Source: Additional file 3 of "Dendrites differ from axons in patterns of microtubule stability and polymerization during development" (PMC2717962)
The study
The authors culture hippocampal neurons from embryonic day 18 rats and compare microtubule stability and polymerization in axons and dendrites as the cells develop, using immunostaining of fixed cells and live imaging of EB1-GFP.

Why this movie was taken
It is the example of an axon at an early stage, 1 day in vitro. It shows one segment of axonal shaft from a neuron transfected with EB1-GFP, with no drug treatment described. EB1 binds the plus-ends of growing microtubules, so a moving bright spot ('comet') marks a polymerizing end and its direction; unbound EB1-GFP gives diffuse fluorescence. Single greyscale channel, one panel, one widefield focal plane, 31 frames. In this view downward is anterograde (toward the growth cone) and upward is retrograde (toward the cell body). The methods give continuous 600 ms exposures, or time series with 750 ms or 1 s exposures; which was used here is not stated. No clock or scale bar is visible in the frames seen.

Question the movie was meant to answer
Is there microtubule polymerization in the shaft of a young axon, and if so, where and in which direction?

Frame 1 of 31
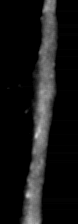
This stretch of young axon is held up by a bundle of overlapping microtubules, which brace the shaft and carry motor-driven cargo between cell body and growth cone. Each microtubule grows mainly at its plus-end by adding GTP-tubulin. EB1 binds the freshly added lattice and lets go as that lattice matures, so a growing end typically carries a patch that is densest near the tip and fades behind it. In other work, microtubules in mature vertebrate axons point almost uniformly plus-end-out, but young axons of cultured rat hippocampal neurons still hold a few of the opposite orientation [PMC12718633]. That predicts growth mostly, but perhaps not only, toward the growth cone. What the movie tests is whether ends also grow along the shaft one day after plating, rather than only at the growth cone, and which way they go.

At this moment the shaft is filled with diffuse EB1-GFP, mostly the unbound pool, with perhaps some weak binding along the lattice. Two concentrations stand out against it, so at least two microtubules are probably polymerizing here. The one midway along the segment is elongated along the axon, with a bright, abrupt anterograde end and a fainter streak toward the cell body, the shape expected of a plus-end growing outward. The more distal one is compact and lies at the axon's edge, so it could instead be a stationary aggregate or a membrane irregularity. Only movement can settle either case.

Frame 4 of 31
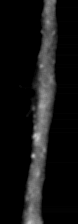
EB1 is redistributing among several sites along the shaft, and two spots in the growth-cone half already move opposite ways. Just beyond the mid-segment, one near the flank opposite the faint side veil steps toward the cell body in each frame, covering nearly half the axon's width in all. Farther out, an interior spot brightens and steps about as far toward the growth cone. Probably one plus-end-in and one plus-end-out microtubule are adding GTP-tubulin, though three steps are few and transport of a short microtubule could look alike. Movement of the axon as a whole cannot explain both.

The mid-segment signal gives no clear direction. It flares, then resolves into at least two patches, one at the axon's edge and one slightly more distal inside. Probably two or more growing ends overlap there, briefly summing their EB1. My earlier reading of one outward-growing end from its shape was too confident, since its bright part did not advance steadily.

The compact distal spot fades almost in place. That fits a plus-end that paused or began to shrink and lost its EB1 sites, but focal drift or a membrane irregularity remains possible. Another spot brightens at the edge just distal to the mid-segment cluster, too recently to judge.

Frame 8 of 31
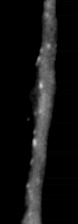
The shaft now shows sustained microtubule growth at several separate places, mostly toward the growth cone. An EB1 spot between the cell-body end and the mid-segment cluster appears, brightens and steps distally from frame to frame, as expected of an end gaining GTP-tubulin. The interior spot in the distal half keeps the same pace and direction before dimming, so it is probably a plus-end-out microtubule too. The mid-segment cluster also shifts distally and narrows to a single streak along the axon's edge, but barely advances in the last step. Perhaps one of its ends stopped growing or left focus while the other remained.

Nearest the cell body, another spot moves steadily the opposite way at a similar pace. It may be a plus-end-in microtubule growing, although transport of a microtubule fragment or labelled particle could look similar. The earlier retrograde spot beyond the mid-segment merges with one coming outward and can no longer be followed. Edge bumps creep more slowly, distally on the flank with the side veil but toward the cell body on the opposite flank, so shaft drift explains none of these runs. The bright edge spot distal to the cluster faded after little movement, so it remains uninterpretable.

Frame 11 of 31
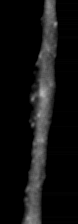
EB1 keeps turning over between growing ends while the axon puts out a small side protrusion. The bright streak at the edge in the growth-cone half fades almost in place, as if that plus-end stopped growing and lost its GTP-tubulin, or left focus. In the cell-body half, the bright end beside the protrusion steps distally, stretches and dims, then brightens as a broader patch slightly further out. The patch lies where steady growth would have carried it, so one end drifting through focus is the simpler reading, though a second end could have joined it.

Nearer the cell body, a new EB1 spot steps distally twice, then smears into a faint streak. In the distal half, the interior spot continues toward the growth cone, still ahead of the edge creep. Nearest the cell body, the opposite-moving spot continues retrograde, then dims almost into the shaft's background. It still fits a minority plus-end-in microtubule without proving one.

The protrusion firms from a faint veil into a stub with EB1-GFP at its tip. Actin probably pushes it out. In other neurons microtubules can enter such protrusions, but here the signal may simply be cytosolic EB1-GFP.

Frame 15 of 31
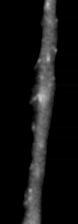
The axon is still polymerizing microtubules within its shaft, and now gives its clearest pair of oppositely moving ends. In the cell-body half, the EB1 comet that had smeared out regains a compact front, brightens, elongates along the axon and advances toward the growth cone faster than most edge features. This best fits a plus-end-out microtubule adding GTP-tubulin. Nearest the cell body, the retrograde spot brightens again after one dim frame and continues along the same path at about the same pace, against the distal creep of bumps on the flank with the side process. So long and even a run makes a plus-end-in microtubule more plausible, though transport of a short microtubule is not excluded.

Beyond the mid-segment, two side-by-side spots reduce to one that shifts distally in small, even steps, only slightly faster than the edge, so its growth is probable but less certain. Two further spots have just appeared nearer the growth cone and have no track yet.

The side protrusion fades and then re-forms as a slanted process joined to the shaft. The EB1 patch at its base keeps moving distally along the shaft, probably the same growing end passing by; nothing shows a microtubule entering the process.

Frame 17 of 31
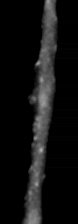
The distal half of the shaft now gives good evidence of outward growth. The EB1 spot beyond the mid-segment, the survivor of the earlier pair, brightens and advances toward the growth cone in two similar steps, while nearby edge bumps creep less far, so a plus-end-out microtubule is probably adding GTP-tubulin there. Farther out, a second spot appears inside the shaft and takes one smaller distal step. Of the pair nearest the growth cone, one creeps distally and the other fades.

In the cell-body half, the earlier elongated comet dims almost in place over these two frames. Its end probably paused or began shrinking as its EB1 sites matured, though loss of focus could look similar. Just distal to it, another spot brightens and shifts outward. The spot nearest the cell body continues retrograde and dims at the edge of view.

On the flank opposite the side process, membrane bumps in the cell-body half also move retrograde, so edge creep is not a uniform drift. The side process rounds into a lobe as the signal at its base weakens, probably reflecting membrane and actin remodelling; no comet enters it.

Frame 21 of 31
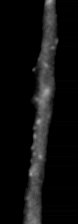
Microtubules in the growth-cone half keep adding tubulin outward. The EB1 spot beyond the mid-segment advances toward the growth cone at a fairly even pace, dimming partway and then brightening again, so a drop in brightness alone need not mean growth has stopped. The next spot out also advances, flares, dims and is lost, through either the end of growth or loss of focus. A bright comet also appears between the side process and the mid-segment and begins to move outward. Nearby edge bumps creep distally too, generally more slowly.

In the cell-body half, an EB1 spot appears and elongates obliquely while moving little. It lies about where the comet lost around frame 17 would have reached, so it may be that end back in focus or a new one. The outward-moving spot just distal to it fades. Beside the side process, a broad EB1 patch condenses into an oblong and shifts toward the cell body in even steps, faster than the edge creep. That fits a plus-end-in microtubule growing or being carried, though the thicker cytoplasm there blurs it.

The lobe forks, thins and shrinks toward the shaft, while a smaller process nearer the cell body extends slightly, suggesting continued actin-based membrane remodelling.

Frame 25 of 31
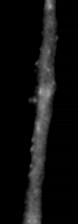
Microtubule ends keep growing outward at several levels of the shaft. At the cell-body end, EB1 sharpens into a comet that steps toward the growth cone, so the stretch where a retrograde spot ran also holds a probable plus-end-out microtubule. Beside the side process, the broad patch resolves into two parallel streaks. The one nearer the process advances distally, while its neighbour takes two more small steps toward the cell body, fades and re-forms. The patch therefore probably includes overlapping ends of opposite orientation, although the thick cytoplasm there makes this uncertain.

Just before the mid-segment's outer half, the bright comet advances, then spreads and dims while its front still moves on. Farther out, the long-running comet keeps its even pace, then fades nearly into the background, through slowed growth or focus loss. Both outpace the creeping edge bumps.

EB1-GFP flares in the side process with little movement, then dims as an outer lobe becomes distinct. A brief microtubule entry or cytosol pooling could explain this. The smaller process fades while a new bump forms nearer the cell body, so its membrane remains labile.

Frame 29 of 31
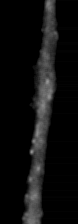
Growth toward the growth cone continues in several parts of the shaft, and some runs now prove long. At mid-segment the EB1 comet takes three fairly even distal steps, then stretches into a dim streak whose front still inches outward, as if growth is slowing and EB1 lingers on maturing lattice. Farther out, a spot brightens just where the comet that faded around frame 25 should have reached, and keeps its course and average pace, ahead of the edge bumps. It is probably the same plus-end-out microtubule, back in focus or growing faster again, rather than a new one. At the cell-body end, the comet creeps outward, then a broader, dimmer signal lies further back. This could be replacement by another end or retrograde motion.

The paired streaks beside the side process blur into a diffuse patch, and neither can be followed further. New EB1 spots then appear in and around it, too recent to assign direction.

The process collapses into a faint veil along the shaft, its inner EB1-GFP spot fading with it. Pooled cytosol explains this simply, but a microtubule that entered and shrank would look the same. On the opposite flank, nearer the cell body, a small bump broadens as it creeps retrograde, probably actin-driven.

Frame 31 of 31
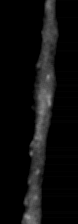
The two EB1 spots that had just appeared near the old side process now move apart, so microtubules probably grow in opposite directions within one short stretch of shaft. The spot nearer the cell body takes two retrograde steps while bumps on the old process's flank creep distally, so shaft drift cannot easily explain it. It fits a plus-end-in microtubule, though transport of a short one remains possible. The other lengthens into a streak whose front advances toward the growth cone, leaving a dimmer patch behind, either maturing lattice or a second end.

Farther out, the long-running inner comet takes one long and one short step but keeps its average pace, still growing after more than twenty frames and over two axon widths. The mid-segment streak dissolves, consistent with its end stopping. Two edge spots creep and dim, more like membrane bumps than growth. New spots near the growth-cone end have no clear track yet.

Overall, this young axon probably polymerizes microtubules along its shaft, mostly outward with a retrograde minority. Without a confirmed frame interval and scale, growth rates remain unknown.

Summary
Overlapping microtubules brace a young axon and serve as tracks for motor-driven transport. A plus-end adding GTP-tubulin gathers EB1, then loses it as the lattice matures or growth stops, so each comet reports only active polymerization. Here ends kept growing along the shaft, well behind the growth cone. Times are frame numbers because the interval is unknown.

By frame 4, one spot in the growth-cone half was stepping outward and another toward the cell body. By frame 8, spots advanced toward the growth cone in both halves, while one nearest the cell body had begun a retrograde run that lasted, with one dim frame, until about frame 16. An outward comet in the cell-body half elongated and dimmed by frame 17. Beyond the mid-segment, one comet advanced evenly from about frame 9 to the end, fading and recovering on the way; another ran through mid-segment from about frame 18 until it dissolved after frame 29. Others faded sooner, through pausing, shrinkage or focus loss. By frame 31, two nearby spots had moved apart. Meanwhile a side process formed, reshaped and collapsed, probably through actin remodelling.

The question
The movie answers this with good support for polymerization in the shaft. EB1 spots appeared and advanced at several levels, from the cell-body end to the growth-cone half, with no single site dominating. Most sustained tracks ran toward the growth cone (for example frames 2–12, 5–17, 8–16, 9–31, 18–29), covering roughly a tenth to a seventh of the axon's width per frame, faster than most edge bumps, so plus-end-out growth probably predominates. The longest lasted more than twenty frames and crossed over two axon widths. A minority ran retrograde at similar or slightly greater pace (frames 1–5, 4–16, 28–31, less surely 18–23), probably plus-end-in growth, although transport of short microtubules is not excluded. Whole-axon drift was negligible. Tracks overlap and drop in and out of focus, so the proportions are uncertain. Without scale or interval there are no absolute rates, and one segment cannot represent all young axons.

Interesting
1. Retrograde spots recur, the longest over about a dozen frames in an even run. They could mean that polarity is not yet uniform at this age; young axons of cultured rat hippocampal neurons still hold a few plus-end-in microtubules, sometimes bundled near the cell body [PMC12718633]. Confidence is moderate. Dual-colour imaging of EB1 and sparsely labelled tubulin would separate growth from transport; repeating it in older axons would test whether the minority disappears.

2. EB1 signals gather in the shaft beside the side process, which could suggest local microtubule nucleation or rescue linked to early branching. Confidence is low: some ends there had grown in from nearer the cell body (frames 5–17, 15–26), the shaft is brighter there, spots are not enriched once that brightness is allowed for, and no microtubule was seen entering. Only the spots at frames 28–31 first became distinct there. Mapping comet origins against actin and membrane labels, then depleting γ-tubulin, would test it.

3. Edge bumps creep distally along the flank bearing the side process, while in the cell-body half of the opposite flank they move toward the cell body for many frames, so they are not simply drifting together. They may be travelling actin-supported membrane protrusions, though microtubule ends lying against the membrane could contribute. Confidence is low to moderate. Imaging membrane and actin labels with substrate beads as a drift reference, with and without acute actin inhibition, would show what moves them.

